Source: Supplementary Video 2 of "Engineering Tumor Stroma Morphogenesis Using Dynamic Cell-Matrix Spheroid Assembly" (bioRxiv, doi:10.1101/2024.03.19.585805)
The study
The authors culture colorectal cancer cell lines in ultra-low attachment round-bottom wells, alone or with small amounts of extracellular matrix (ECM), and test how the added matrix affects the cultures. One matrix is SIS ECM: decellularized, pepsin-digested porcine small intestine submucosa.

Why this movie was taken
It is one of a set of live recordings comparing cell lines and matrix conditions. Here mouse MC38 colorectal cancer cells are mixed with dilute SIS ECM (working concentration 125 µg/mL; about 2,500 cells per well in 100 µL). Single panel, greyscale transmitted light, no fluorescent marker, 10x objective. Imaging began within 5 min of plating, at 37°C and 5% CO2, one image every 15 min, with a pause for feeding. The file name says days 0 to 3, but 192 frames at 15 min would be about 48 h, so exact timing is unsure. No clock or scale bar visible in the frames supplied.

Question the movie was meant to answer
How do MC38 cells arrange themselves over the first days after plating with dilute SIS ECM, and on what time scale?

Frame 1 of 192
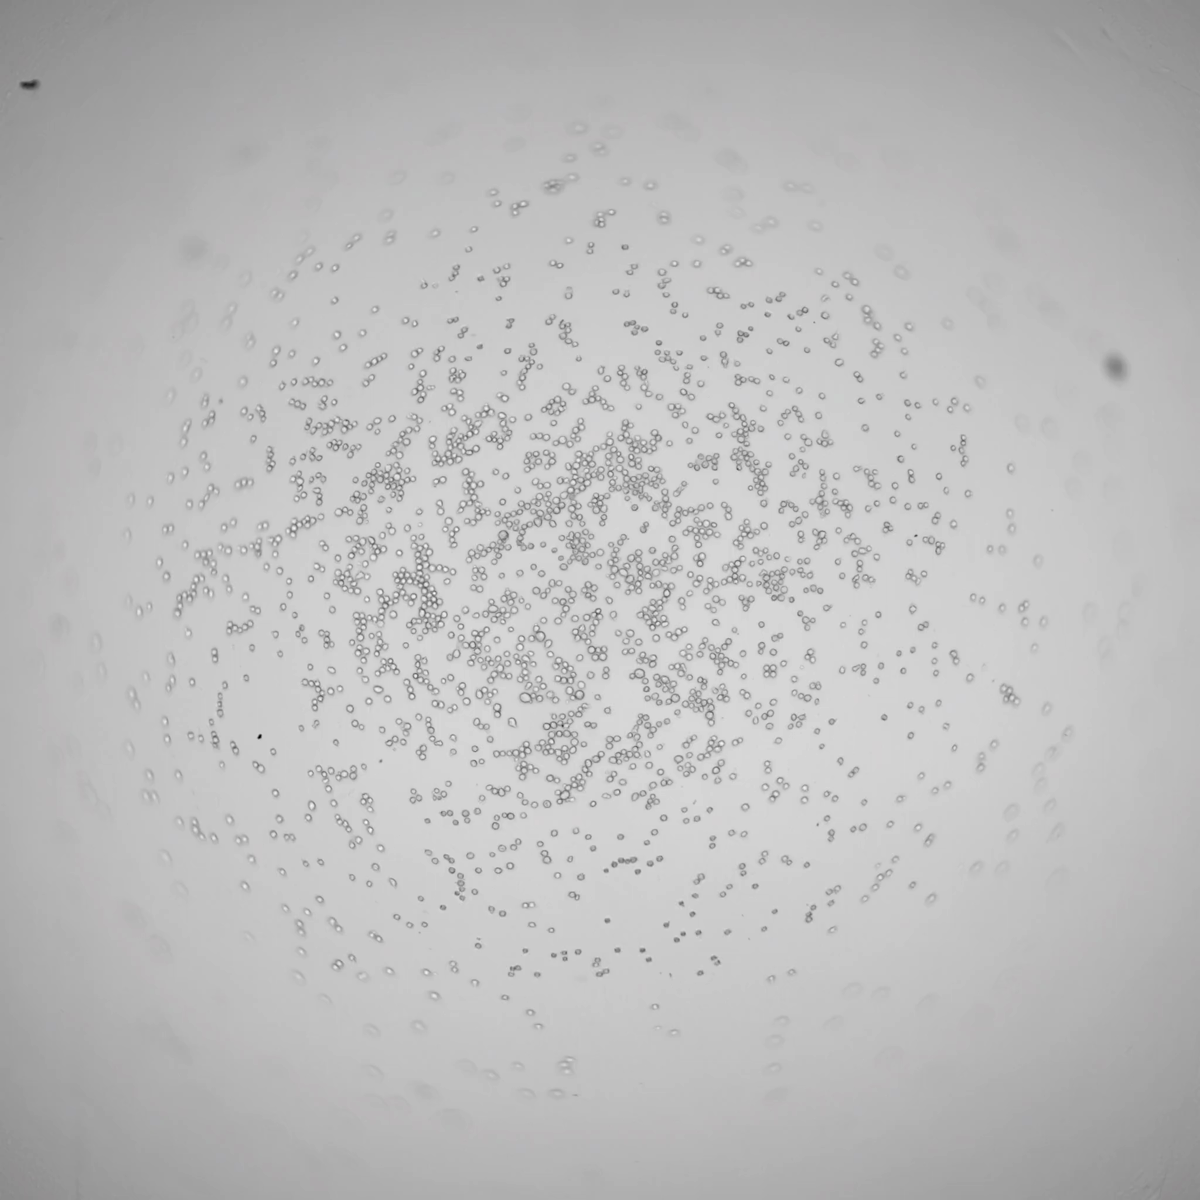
MC38 colorectal cancer cells have just been plated as a single-cell suspension in a well whose coating denies them a surface to grip, so their lasting attachments must be to one another or to the added matrix. In such wells, gravity first gathers cells on the curved floor. Cadherins can then join neighbours, integrins can bind matrix proteins, and actomyosin contraction can pull loose contacts into a compact aggregate. SIS ECM is rich in fibrillar collagen, which can reassemble at 37 °C after pepsin digestion. At this dilution it probably acts as scattered tethers between cells rather than a supporting gel, but no matrix is visible here. The experiment asks whether the cells gather into one body, several clusters or a loose sheet, and how quickly.

The cells are still in the settling stage: they are round, separately outlined and without visible protrusions, as expected of freshly detached cells. They lie most densely over the well's centre and thin out up its sloping wall, where they blur out of focus. Many already touch in short chains and small flat patches, but each keeps its own round outline, so these are probably chance contacts or early weak adhesions. No compaction is visible yet.

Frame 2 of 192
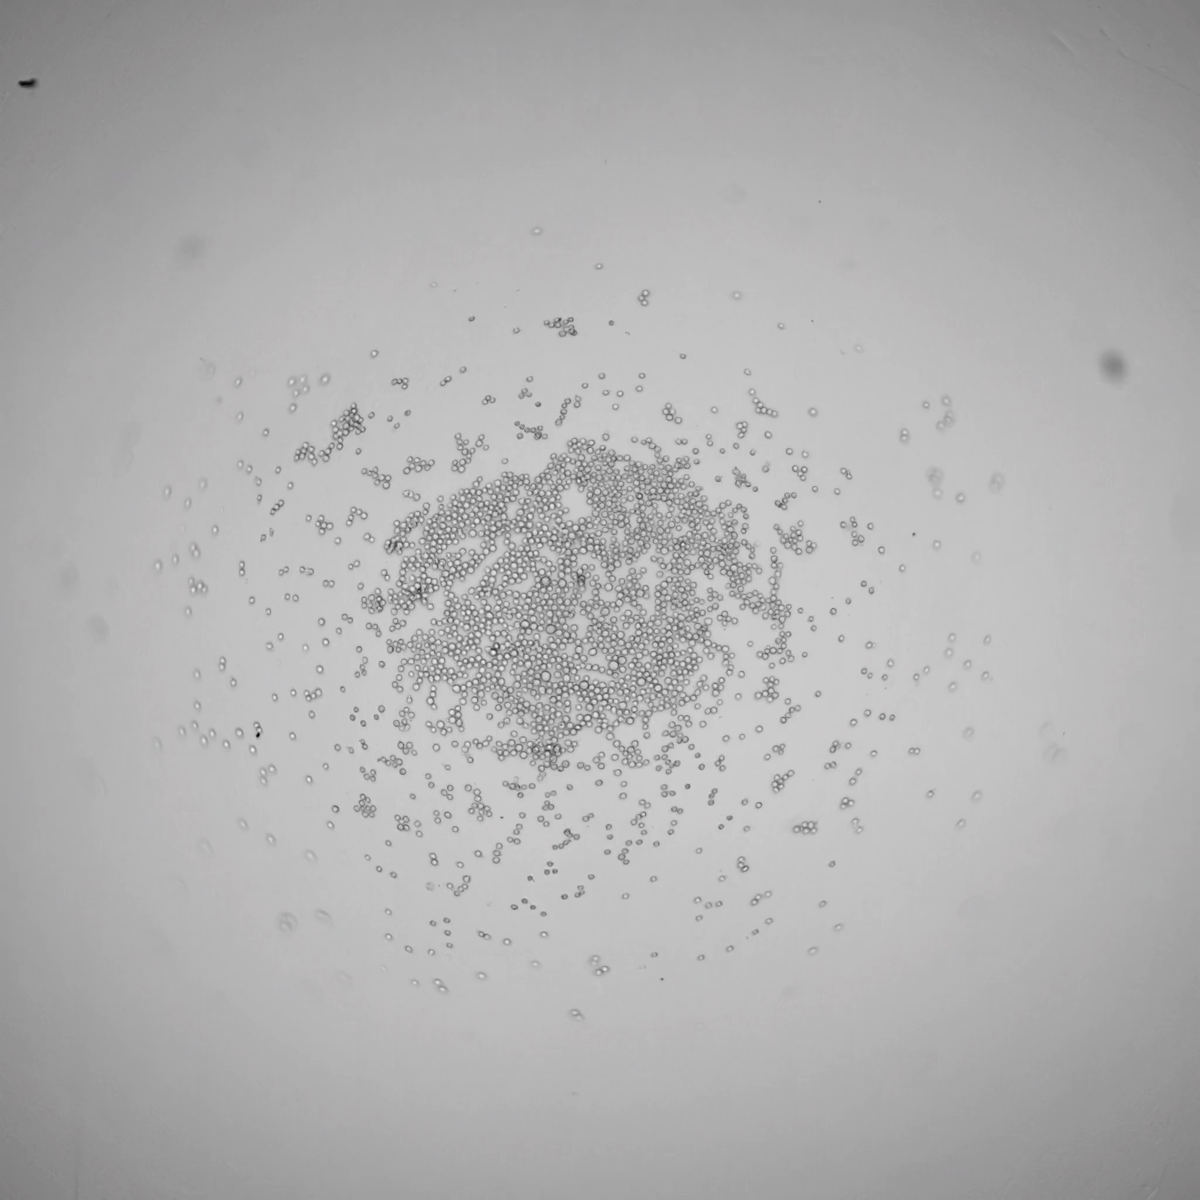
Gravity is now gathering the MC38 cells. In about one frame interval, nominally 15 min, most have collected into a broad, loosely packed raft at the bottom of the well, while the slopes have largely emptied. Many cells must have travelled ten or more cell diameters, far faster than tumour cells usually crawl, and they remain round without visible protrusions. They are therefore probably rolling and sliding down the non-adhesive wall, perhaps helped by fluid drift, rather than migrating or being pulled in by contraction.

The raft is mostly one cell thick, and its cells keep separate round outlines, so junction-driven compaction is not yet evident. Its irregular gaps, and the small clumps still on the slope, suggest that some contacts already resist rearrangement. Early cadherin bonds or matrix tethers could do this, but incomplete settling could also leave gaps. Crowding now gives the cells the sustained contact that stronger adhesion needs.

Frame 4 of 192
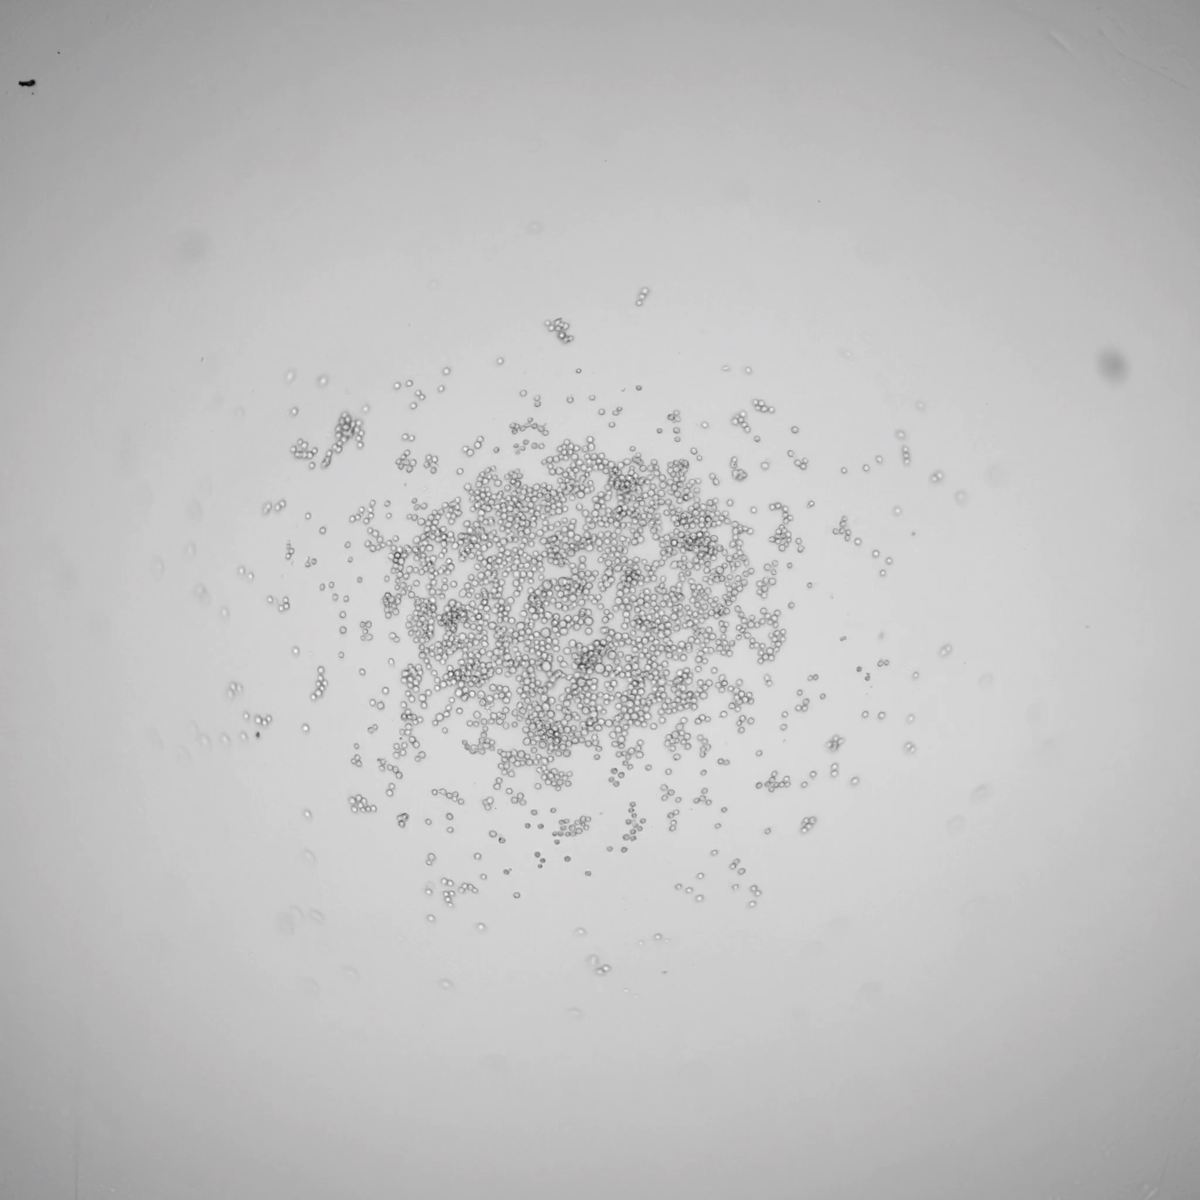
The MC38 raft is beginning to change from a gravity-gathered layer into locally adhering clusters. Over nominally 30 min, arriving cells first filled the raft into a nearly continuous sheet. The sheet then opened into a mesh of small clumps and chains, with new gaps and several darker patches where cells probably overlap in more than one layer. Settling alone should close gaps, so neighbours are probably starting to hold together and draw in locally, through early cadherin bonds or shared collagen tethers. Fluid drift rearranging a weakly bound layer could also do this, and no matrix is visible to decide between them.

The raft's overall width has hardly shrunk and its cells remain round, so whole-aggregate compaction has not begun. Single cells keep leaving the slopes, while some clumps stay there and look slightly tighter, consistent with cohesion or snagging on matrix. Because the first gaps largely filled, incomplete settling now explains them better than resistant contacts.

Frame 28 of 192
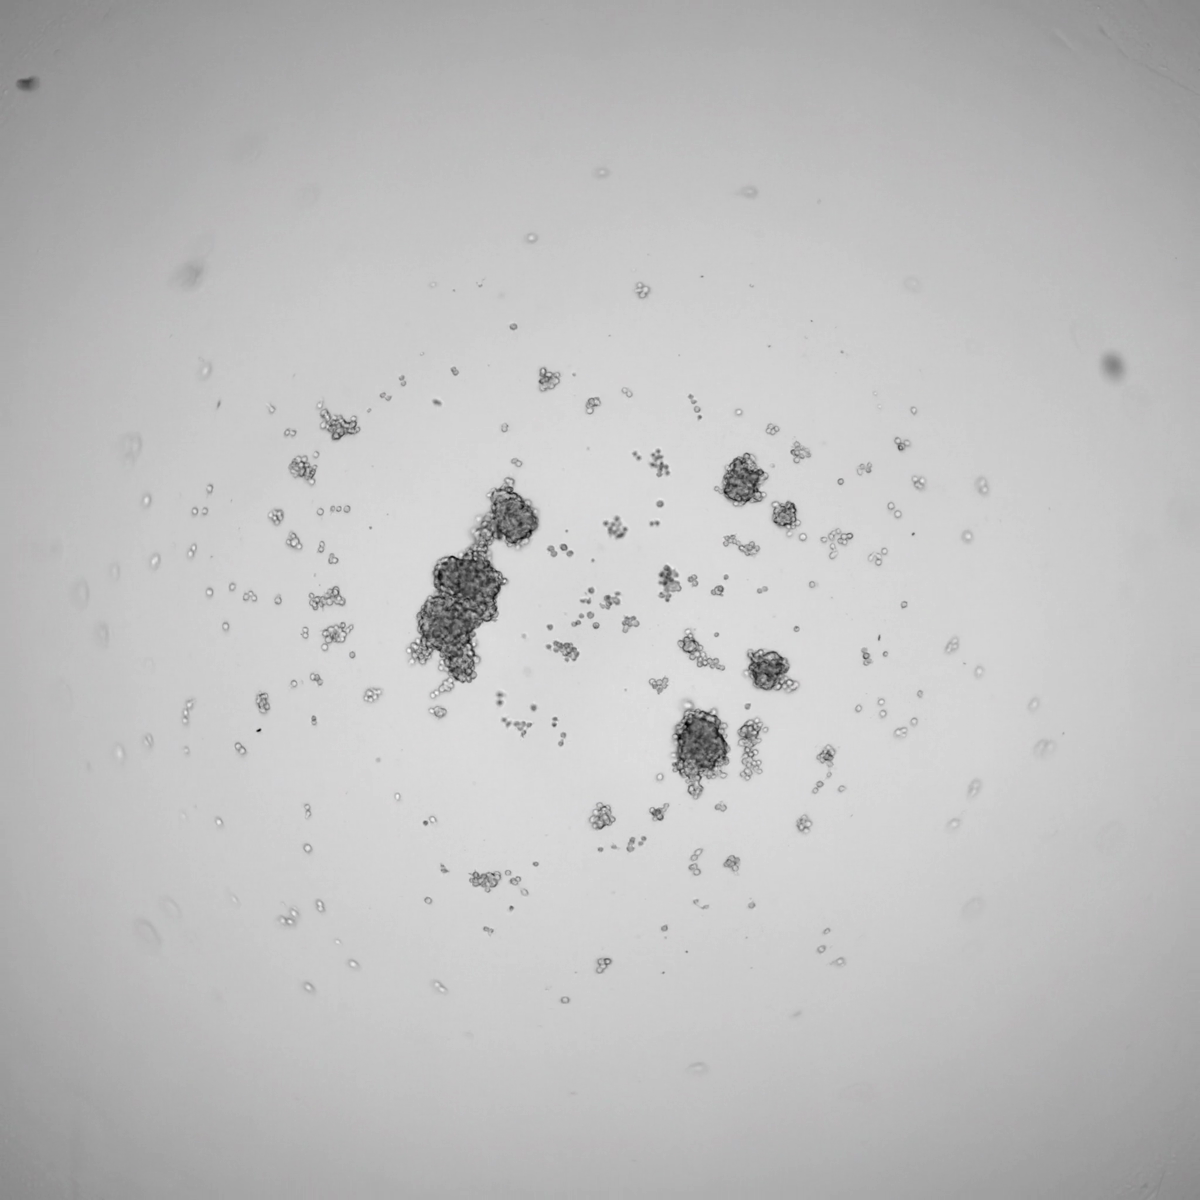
The MC38 cells have pulled themselves out of the raft into several compact, multilayered aggregates, some of which are now fusing. The raft broke up fastest, within about the first nominal hour, leaving clumps and cell strands. Over the next five hours a three-armed strand drew in its arms and rounded up, while a chain of cells between clumps shortened and brought them together as one lobed body, with another cluster still joined by a narrow bridge. Such rounding and bridge-shortening favour cohesion with contraction over fluid drift, probably through cadherins and actomyosin. Collagen gripped by integrins could carry some of the pull, but no matrix is visible and this movie alone cannot show its contribution.

The larger aggregates remain off-centre, and those without visible bridges stay separate, so gravity alone is not merging them. Their interiors are dark and tightly packed, but round cells still fringe their edges and the lobes persist, so compaction and fusion are incomplete. Many single cells and small clumps remain unrecruited, perhaps out of reach, poorly adhesive or damaged.

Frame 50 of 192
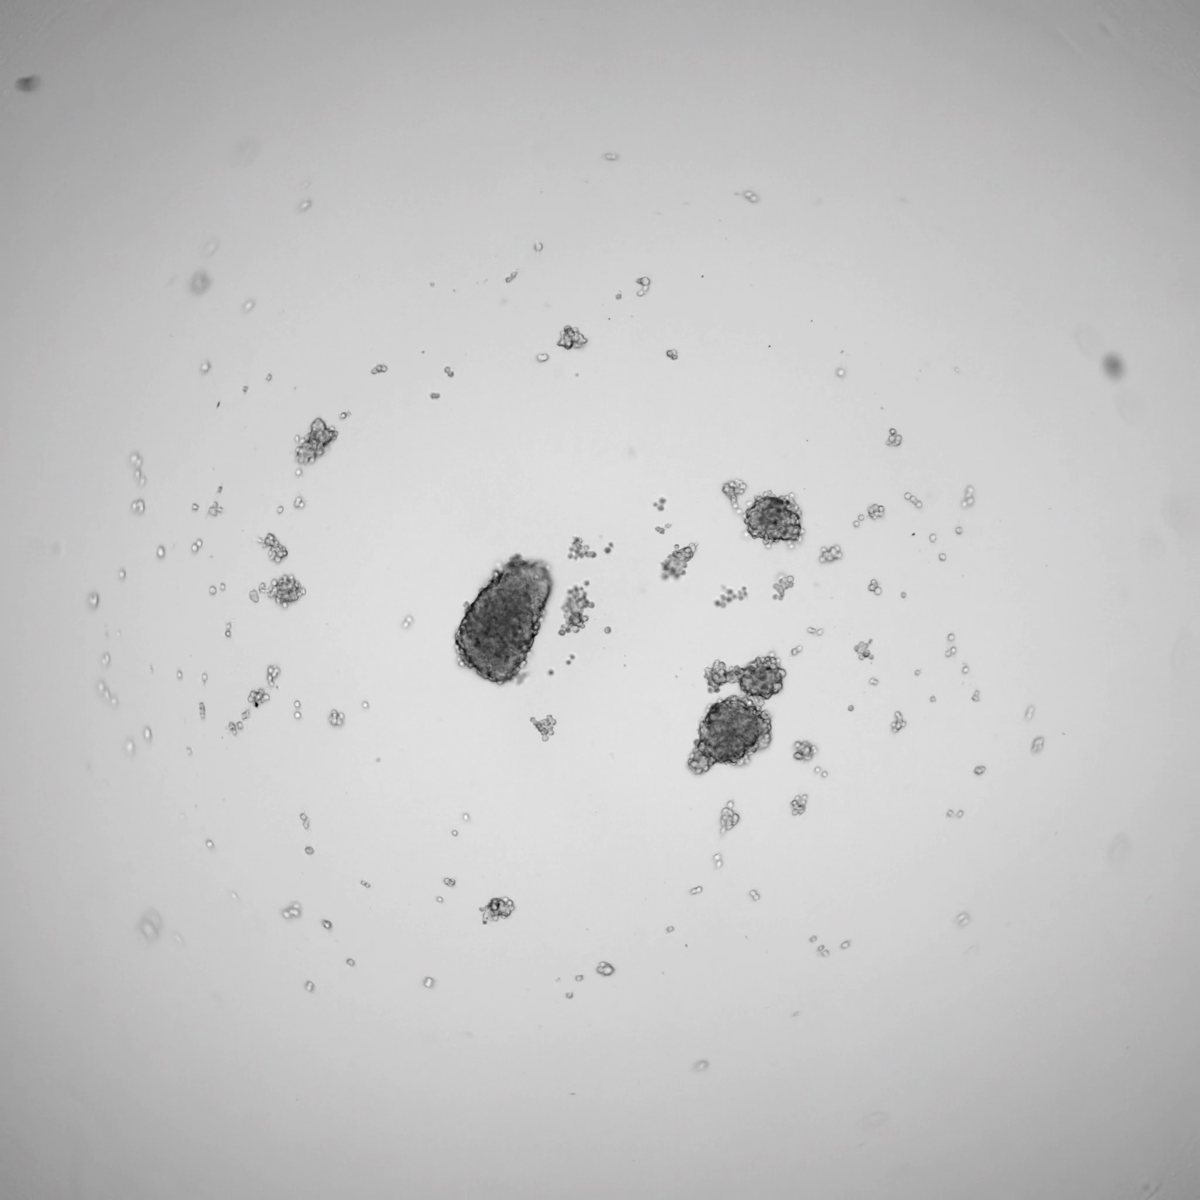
The MC38 aggregates are now fusing and smoothing, much as a cohesive tissue rounds up under its own surface tension. Over nominally 5.5 hours, the bridged cluster was drawn against the lobed body within about the first hour. Their narrow neck then widened and the notch filled more slowly, leaving one ovoid about a third shorter. Most round cells fringing this body have been absorbed, and its edge is smoother and darker, suggesting that cells are exchanging neighbours under cadherin adhesion and cortical actomyosin tension. One end still looks paler, probably thinner, so the ovoid is not yet fully rounded.

Smaller aggregates are also taking in adjacent clumps and strands. Two of them, about six cell diameters apart at the start, closed steadily to near-contact, and a few cells now span the join. They had no visible bridge beforehand, so my earlier link between bridges and merging was too strict; drift or unseen matrix could bring close neighbours together. The ovoid remains well apart from these bodies, and loose dark cells beside it stay unincorporated, so proximity alone is not enough. Those cells may be poorly adhesive or dying.

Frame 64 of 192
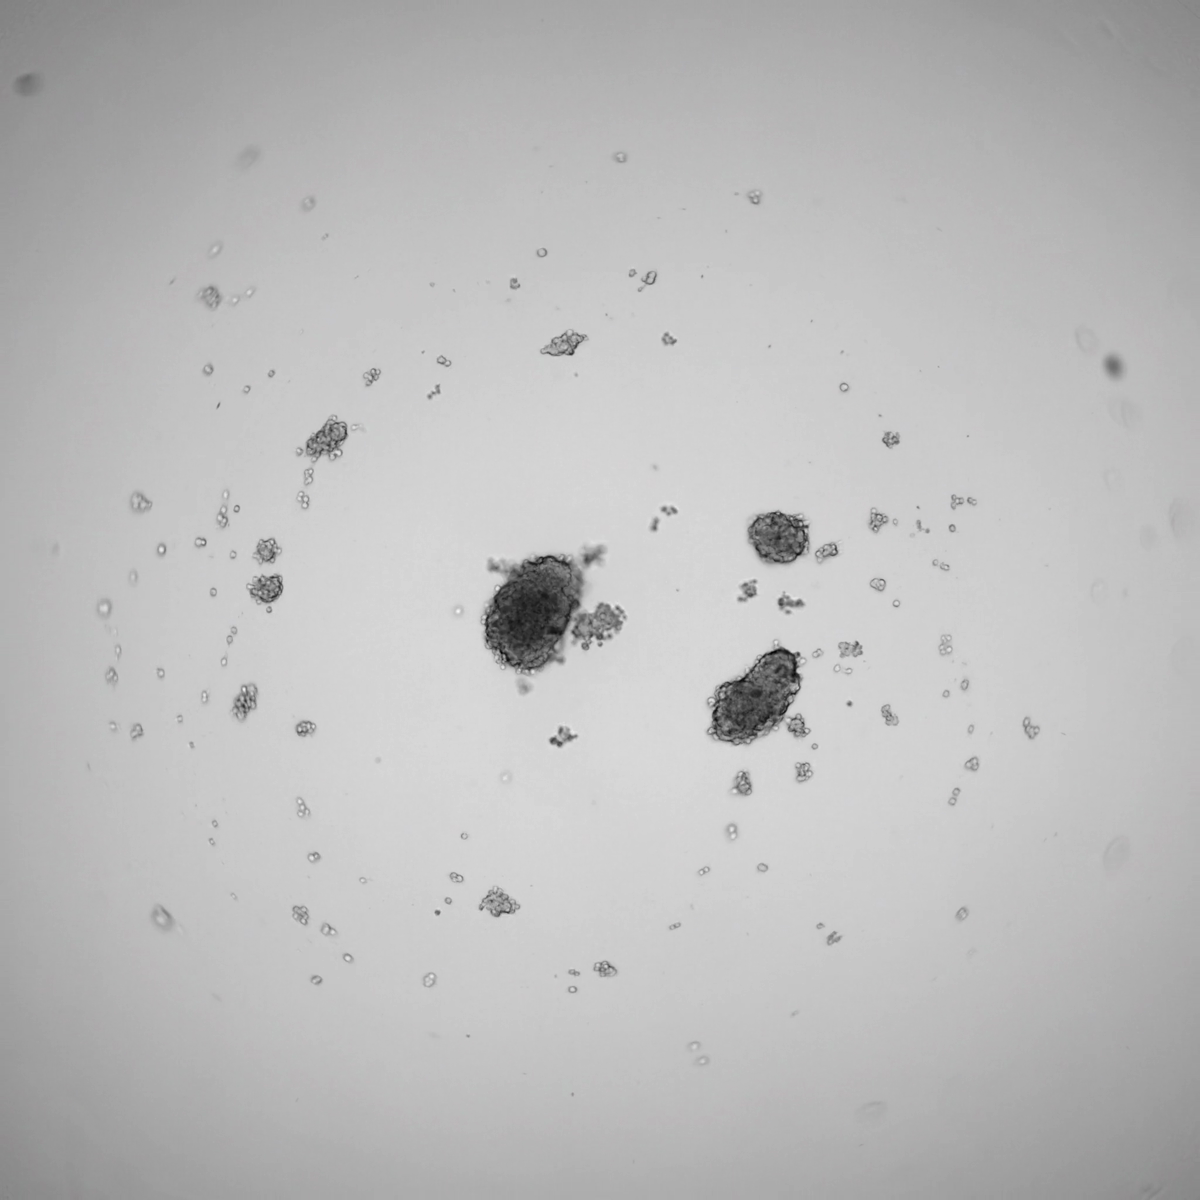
The MC38 aggregates are repeating the same fusion sequence at a smaller scale. Two neighbouring bodies, linked at first by only a few cells, pressed together within about half an hour, their neck widened over the next two hours, and by nominally 3.5 h they were one elongated body with a side lobe drawn in. A third aggregate absorbed its attached clump and rounded. The large ovoid has become slightly shorter and broader, with a darker core, so its cells are probably piling deeper as cortical tension rounds the tissue.

The loose dark cells beside the ovoid have joined another clump that drifted in, and together they now abut its flank. This weakens my suggestion that they are poorly adhesive, although they keep a grainy outline and are not yet absorbed. Blurred cell clumps also cling around the ovoid's edge; some were nearby beforehand, while others could be shed from it. The ovoid has shifted slightly toward the other main aggregates, by sliding or traction through unseen matrix, but three separate bodies remain.

